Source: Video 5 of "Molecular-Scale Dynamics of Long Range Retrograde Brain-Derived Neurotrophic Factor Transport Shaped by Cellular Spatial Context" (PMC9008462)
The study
The authors grow dorsal root ganglion sensory neurons from E14 rat embryos in microfluidic devices that separate axon endings from cell bodies. They add the neurotrophin BDNF, linked to red-emitting quantum dots (QD655), to the axon endings (250 pM, 10 min), then film individual dots in living neurons at 37°C within the next 2 h.

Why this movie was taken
It illustrates single-particle tracking of BDNF-QDs along axons with a long recording at a high frame rate. The grey image is quantum-dot fluorescence, with bright spots as candidate dots; the neuron itself is not labelled. The coloured line appears to be the computed trajectory, coloured by time (bar at right, blue early to red late). Single panel; axes in µm. Printed clock: frame 100 (5.887 s) to frame 1000 (59.401 s), about 0.06 s per frame. Widefield, one fixed focal plane. Unsure: which axon region is shown, and which direction the cell body lies.

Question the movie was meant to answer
How does the position of a single BDNF-QD change over short and long timescales during the recording?

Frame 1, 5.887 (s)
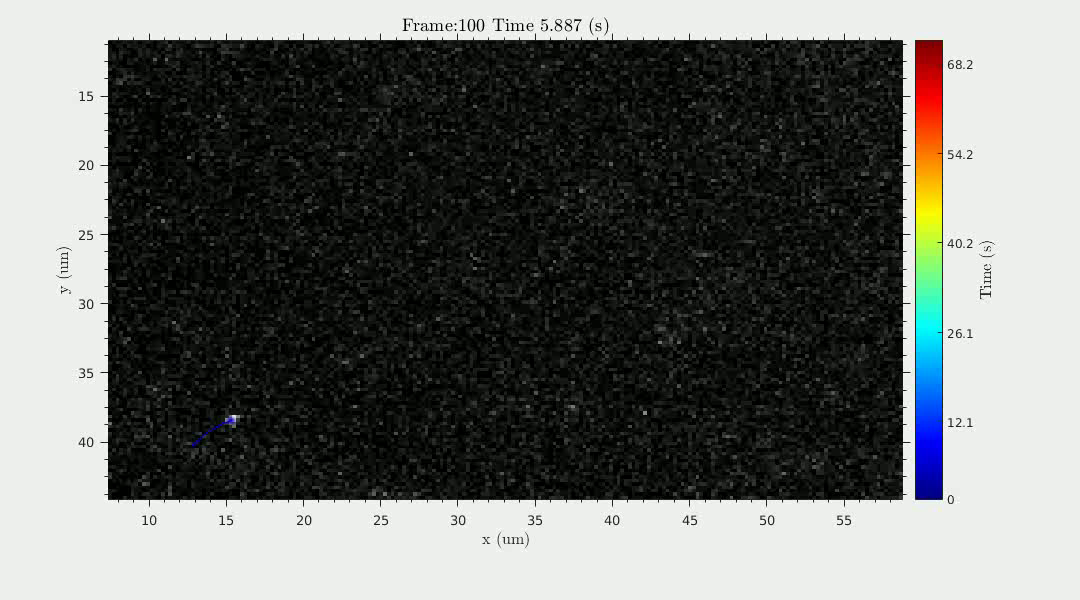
Sensory axons carry neurotrophin signals from their endings to a distant cell body. In known work, BDNF binds TrkB (and p75NTR) at the terminal, the complex is endocytosed, and the resulting signalling endosome is hauled toward the soma by cytoplasmic dynein along microtubules, whose plus ends point away from the cell body in axons. Kinesins can pull the same organelle the other way, so a cargo may run, pause or briefly reverse. Here BDNF carries a quantum dot, so the dot reports the ligand and, presumably, the endosome holding it; the receptor, motors, microtubules and axon are all unseen. Fast sampling, about 0.06 s per frame, probes both the small step-to-step jitter and the net travel over a minute.

At 5.9 s one BDNF-QD is already in motion: its spot sits at the leading end of a gently curved track about 3 µm long, a mean net speed near 0.5 µm/s if the track began at time zero. That directed, nearly unbranched path fits motor-driven transport in an axon better than free diffusion, which would tend to double back. Retrograde travel is likely given the labelling at axon endings, but the frame does not show where the soma lies.

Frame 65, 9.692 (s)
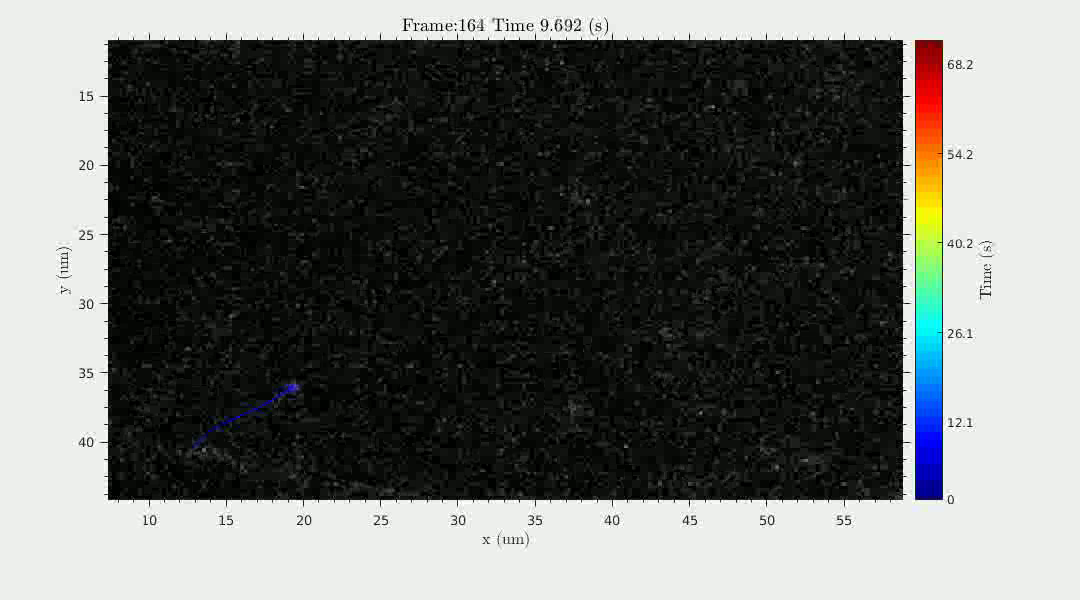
The endosome presumably carrying BDNF pauses, slips back a little, then begins a sustained run. The tracked BDNF-QD holds its place just after 5.9 s, moves about 0.4 µm backward along its track between 6.2 and 6.6 s, regains that by about 7 s, then travels about 4 µm in the next 2.6 s, roughly 1.6 µm/s and without visible reversal. The earlier mean of 0.5 µm/s therefore averages over slower phases rather than describing its running speed.

This pace fits fast axonal transport but does not give the direction: in other neurons, endosomes going toward the soma average about 1.9 µm/s (PMC4674899), and BDNF-QDs going away from it run at about 1.5 µm/s (PMC9952218). The brief slip before the restart probably reflects motors disengaging, recoiling from an obstacle or opposing one another before one set, likely dynein, wins. The nearly straight path, continuing the earlier heading, suggests the same microtubule bundle still guides the cargo.

A second, untracked dot about 20 µm away also moves. It slides about 1.5 µm in one second, waits briefly, then returns over about 1.2 s to where it began and stays there while its brightness flickers. The smooth out-and-back course is too large and too steady for localization noise, so this particle is mobile and probably carried by motors in both directions, though whether it is inside an axon is unknown.

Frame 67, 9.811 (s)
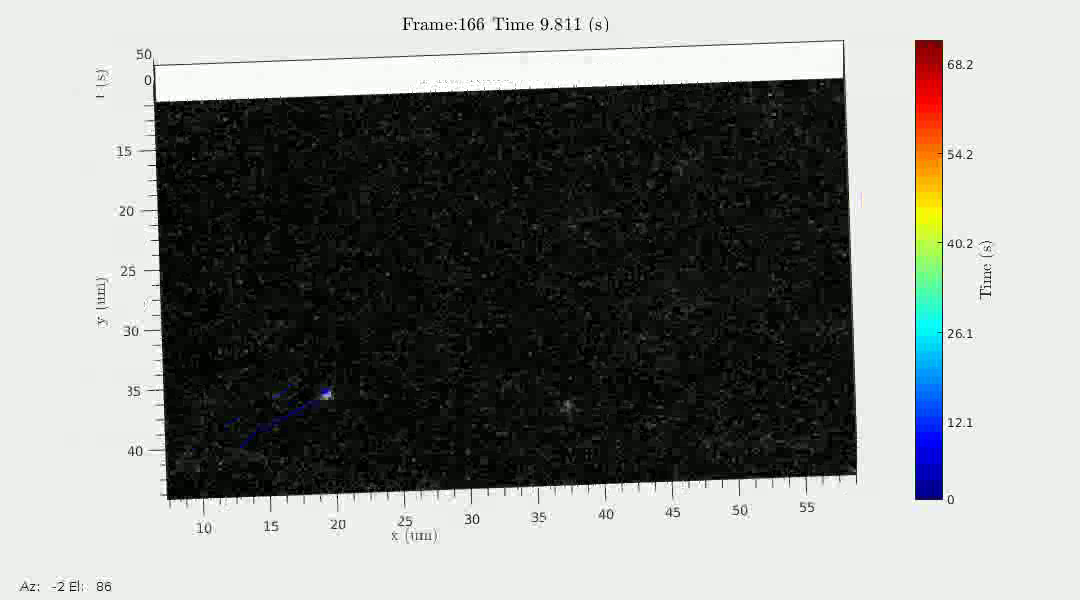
The endosome presumed to carry BDNF shows no resolvable change in its transport over this 0.12 s. Read against the axes, the BDNF-QD still sits at the front of its track, near 19.5 µm in x and 36 µm in y. At the earlier 1.6 µm/s it would advance only about 0.2 µm, too little to separate a continuing run from a new pause here. The apparent displacement and altered slope come from the plot tilting to show a time axis, so they are not a turn of the cargo or movement of the axon.

The untracked dot, about 18 µm away, is still where it came to rest after its out-and-back excursion. Its position is steady while its brightness changes, which fits quantum-dot blinking on a particle that is paused for now. Because it moved about 1.5 µm a few seconds ago, it is unlikely to be BDNF-QD stuck to the surface; a stalled endosome is more probable.

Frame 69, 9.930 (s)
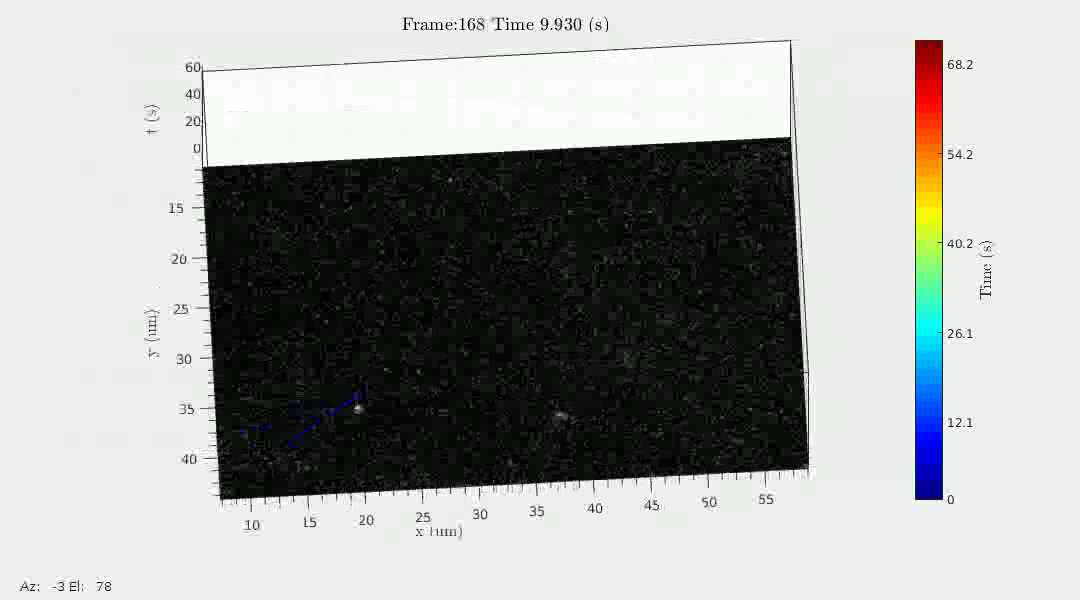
The endosome presumed to carry BDNF shows no resolvable change over these 0.12 s. Corrected for the tilted axes, its BDNF-QD remains near 19.5 µm in x and 36 µm in y; any advance is at most a few tenths of a micrometre, about what a continuing run at 1.6 µm/s would give and about the limit of reading these axes. So dynein, the likely motor, could still be pulling, or the cargo could have just paused.

The gap now seen between the dot and its track arises because the plot lifts the track along the time axis; it is not the cargo leaving its path.

The untracked dot also keeps its position, near 37.4 µm in x and 37.5 µm in y. It has now rested there for about a second after its 1.5 µm excursion, so it behaves as a paused particle; the interval is too short to say what holds it.

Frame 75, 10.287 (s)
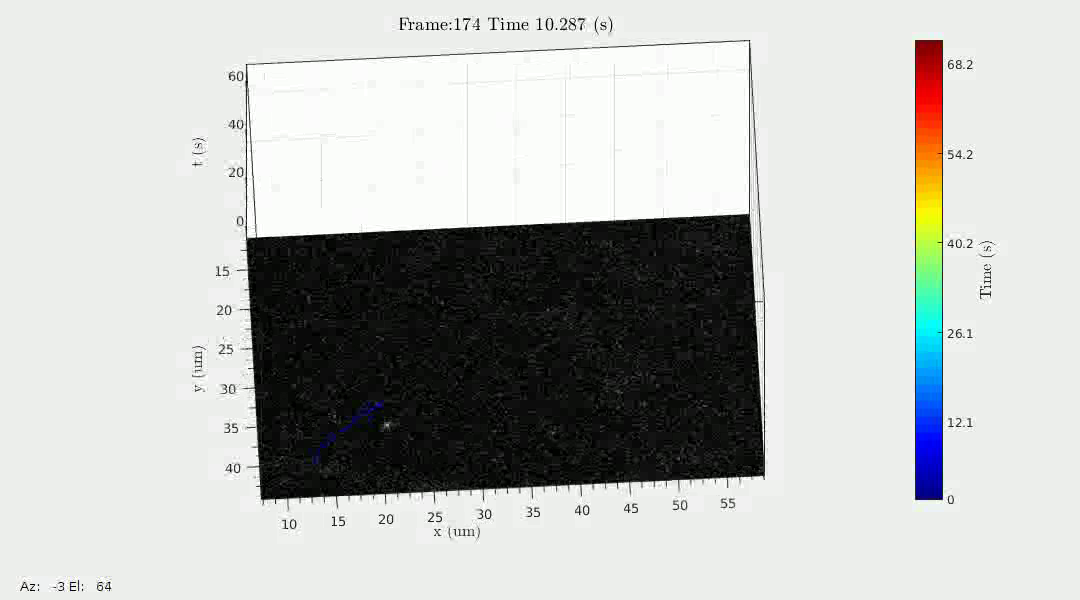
The endosome presumed to carry BDNF is probably still running, so its motors, likely dynein, have not let go for long. Corrected for the tilted axes, the BDNF-QD advances from about 19.7 to 20.4 µm in x, while y falls from roughly 35.8 to 35.4 µm, on the same heading as before. That is about 0.8 µm in 0.36 s, or around 2 µm/s. With a reading error of a few tenths of a micrometre, this is compatible with the earlier 1.6 µm/s and not evidence of acceleration. It weakens the idea, left open in the last notes, that the cargo had just paused, although stops shorter than these steps could be missed.

The untracked dot holds its place near x 37 µm until about 10.2 s, then disappears at 10.3 s without first moving away. Loss in place favours quantum-dot blinking over transport, though defocus remains possible.

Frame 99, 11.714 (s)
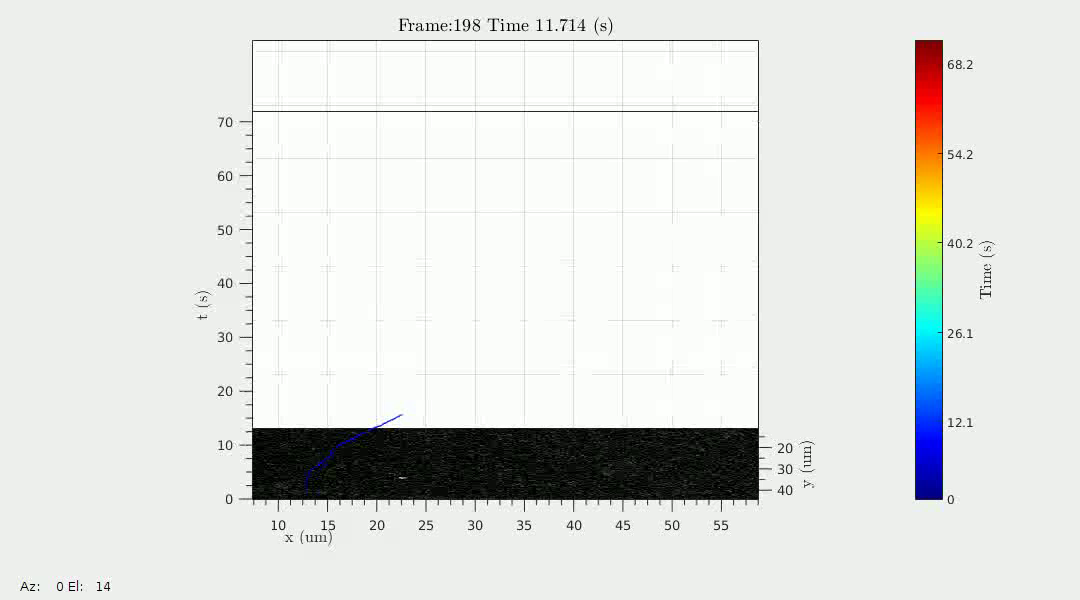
The motors, likely dynein, keep hauling the endosome presumed to hold BDNF along the same axonal path, with no resolvable pause or reversal. The BDNF-QD goes from about 20.5 to 22.5 µm in x, with y falling accordingly, roughly 2.3 µm along the path in 1.43 s, or 1.6 to 1.7 µm/s. The track is slightly steeper in time here than over the previous second, so the brief 2 µm/s seen then may have been real, but the difference is small.

Tilted almost side-on, the plot shows the track against time, where a steep line means slow cargo. The endosome was nearly stationary for roughly the first 3 s, moved haltingly, then settled into this nearly straight-sloped run. Such constancy suggests processive motors, perhaps several sharing the load, with little effective opposition, though tug-of-war shorter than this resolution could be hidden.

The untracked dot is back at its resting place near 37.5 µm in x by 10.4 s and keeps it until about 11.1 s. Its later fading accompanies the image plane turning edge-on, so it says little about the particle. Its return to the same place fits blinking of a paused particle, not one that is permanently fixed, since it moved about 1.5 µm earlier.

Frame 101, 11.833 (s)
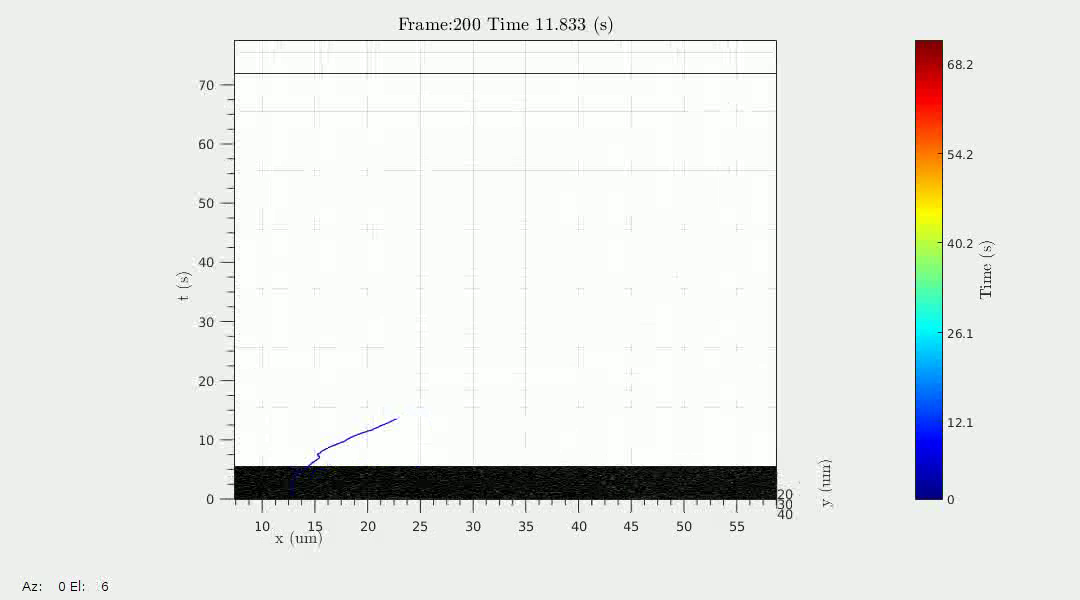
The endosome presumed to carry BDNF is probably still running. Its track tip moves from about 22.5 to 22.8 µm in x over 0.12 s, about what 1.6 µm/s predicts and no more than the reading error. The image plane is now almost edge-on, so the quantum-dot spots, including the untracked one, cannot be judged.

The nearly side-on track does sharpen the cargo's history. The endosome sat near 13 µm, advanced to about 15.5 µm, then slipped back about 0.3 µm in x by 6.6 s, the small hook that marks the pause noted earlier, before covering about 7 µm at a fairly steady 1.5 µm/s. A short slip flanked by directed movement, resuming the same way, suggests that the cargo kept a hold on its track or quickly regained it. A brief opposing kinesin pull, recoil after dynein let go, or an obstacle could equally explain it.

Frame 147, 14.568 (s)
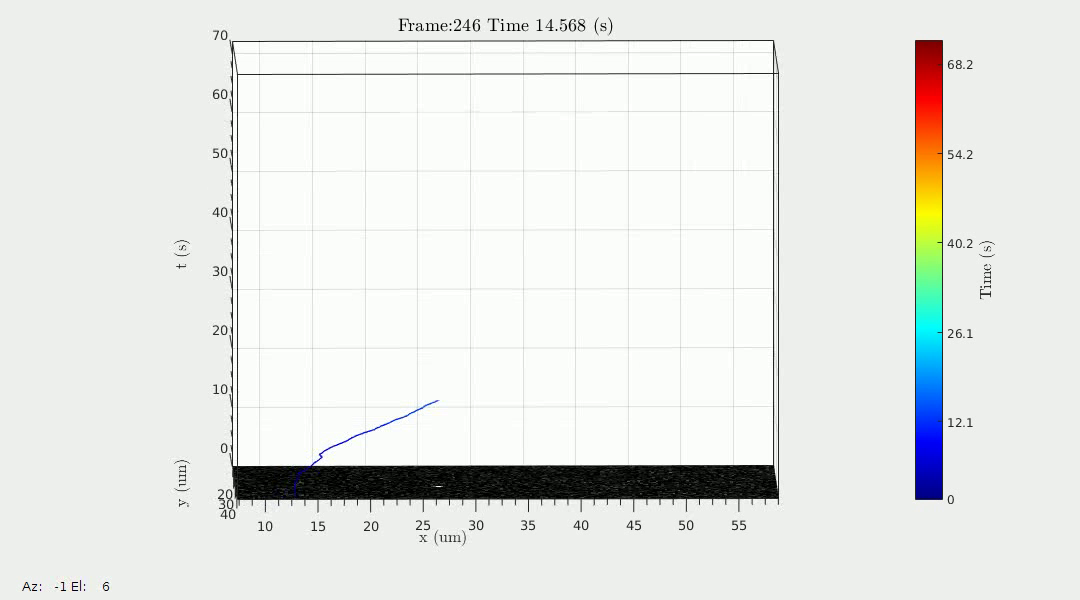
The motors, likely dynein, keep hauling the endosome presumed to carry BDNF the same way, with no clear stop or reversal. Its track tip goes from about 22.8 to 26.6 µm in x over 2.7 s, roughly 1.4 µm/s. Because the cargo also moves in y, which this view hides, that is about 1.6 µm/s along its path, the same as before. The BDNF-QD reappears directly beneath the tip, confirming that the track still follows a real particle.

The track steepens a little in places after about 12.3 s, but the change is slight, near 1.3 against 1.5 µm/s in x. It is too small to assign to a crowded stretch of axon or to fewer engaged motors, and in other sensory axons endosome speed is a poor measure of motor number, because drag on so small a cargo is low (PMC4674899).

The almost purely side-on view also separates the early phases: the endosome stayed near 13 µm for about 3.5 s, then moved some 2 µm in x at roughly 0.9 µm/s before the known slip. That first run was therefore slower than the one after it, perhaps because it included short pauses.

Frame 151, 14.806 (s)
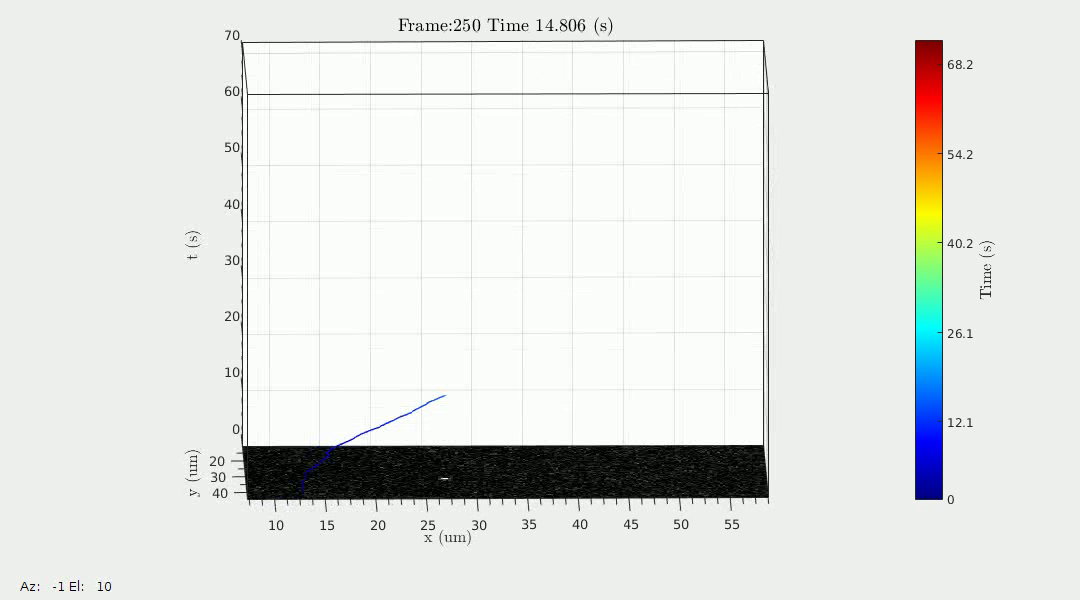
The motors, likely dynein, still seem to be hauling the endosome presumed to carry BDNF. Over this 0.24 s the BDNF-QD advances by at most about 0.3 µm in x, the step expected at the recent pace but close to the reading error. The newest track segment keeps the slope of the run before it, so nothing suggests that the motors have changed direction or let go.

The plot has tilted enough to show y again, putting the dot near 31 to 32 µm, down from about 35.4 µm at 10.3 s. The cargo has therefore kept its oblique heading, presumably following the axon.

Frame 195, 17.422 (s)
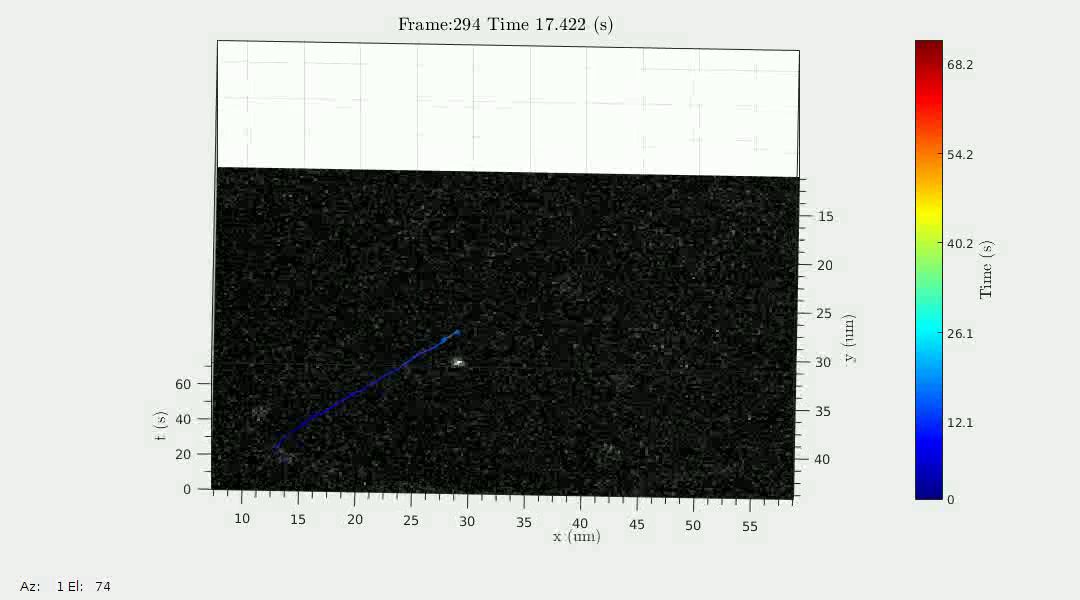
The motors hauling the endosome presumed to carry BDNF stall for about 1.5 s, lose a little ground, then start pulling it the same way again. The BDNF-QD finishes its run at about 27.4 µm in x by 15.3 s, creeps to about 27.9 µm by 16.2 s, slips back roughly 0.4 µm by 16.5 s, then moves off from about 16.8 s and reaches about 29 µm by 17.4 s. That restart is near 2 µm/s, although so short a step carries a large reading error.

The track gathers into a small knot during the stop and then extends beyond it, and the dot stays visible, so blinking did not create the pause. A slip followed by recovery fits a cargo still tethered near its microtubule while motors, likely dynein, meet an obstacle or are briefly overcome by kinesin. Full detachment is less likely but not excluded. In other rat sensory neurons, neurotrophin-carrying vesicles typically stop and go in this way (PMC4735336). After the stall the cargo resumes its oblique heading, so the same axonal path probably still guides it.

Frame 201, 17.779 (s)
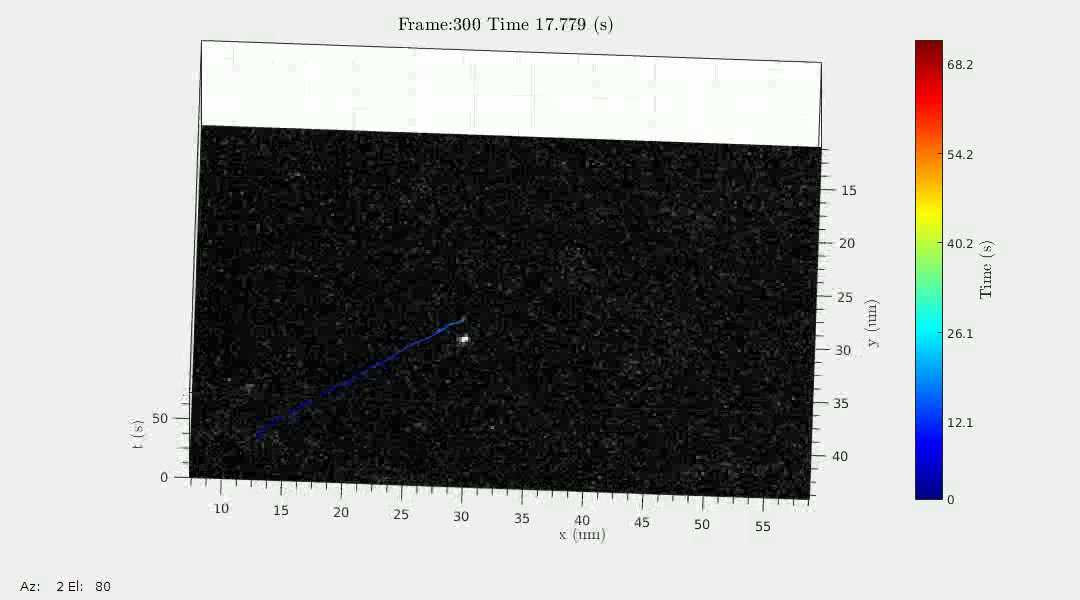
The motors, likely dynein, keep pulling the endosome presumed to carry BDNF in its earlier direction, so the restart was the beginning of a real run rather than another wobble within the stall. The BDNF-QD goes from about 28.9 to 29.8 µm in x, with y near 30.5 falling to about 30 µm, advancing at each step without an evident reversal. That is roughly 1 µm along the path in 0.36 s, or 2 to 3 µm/s. Because reading error is a few tenths of a micrometre, this only hints at a faster run than the earlier 1.6 µm/s.

If the higher speed is real, the motors may have cleared an obstacle or been freed from opposing kinesin, letting the full pulling team move the cargo with less drag. The movie cannot separate these. The heading before and after the stall is similar, which argues against a lasting loss from the axonal track, though a switch between parallel microtubules would be invisible here.

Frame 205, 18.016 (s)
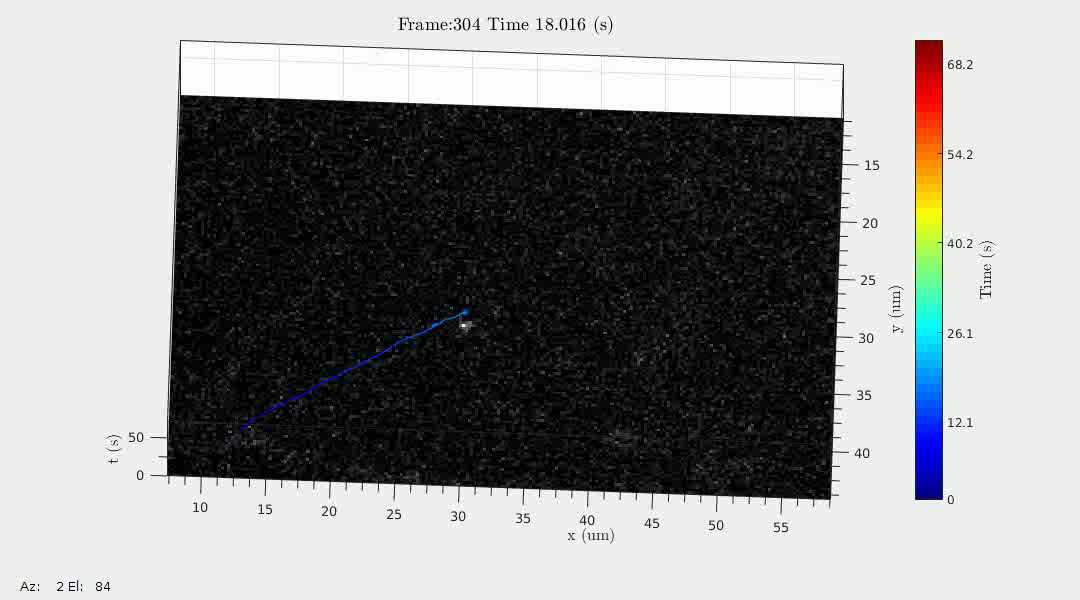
The endosome presumed to carry BDNF slows, so the motors, likely dynein, do not hold the fast pace of the restart. Corrected for the tilted axes, its BDNF-QD moves only from about 29.8 to 30.0 µm in x over 0.24 s, with y unchanged near 30 µm. At the 2 to 3 µm/s estimated just before, it should have covered about 0.5 to 0.7 µm. The dot stays visible, so blinking is not the cause.

The shortfall is close to the reading error and 0.24 s is short, so a brief slowdown is the most this interval supports. It could reflect a momentary loss of motor contact or a small obstacle, or simply an overestimate of the speed just before; a new stall is not established.

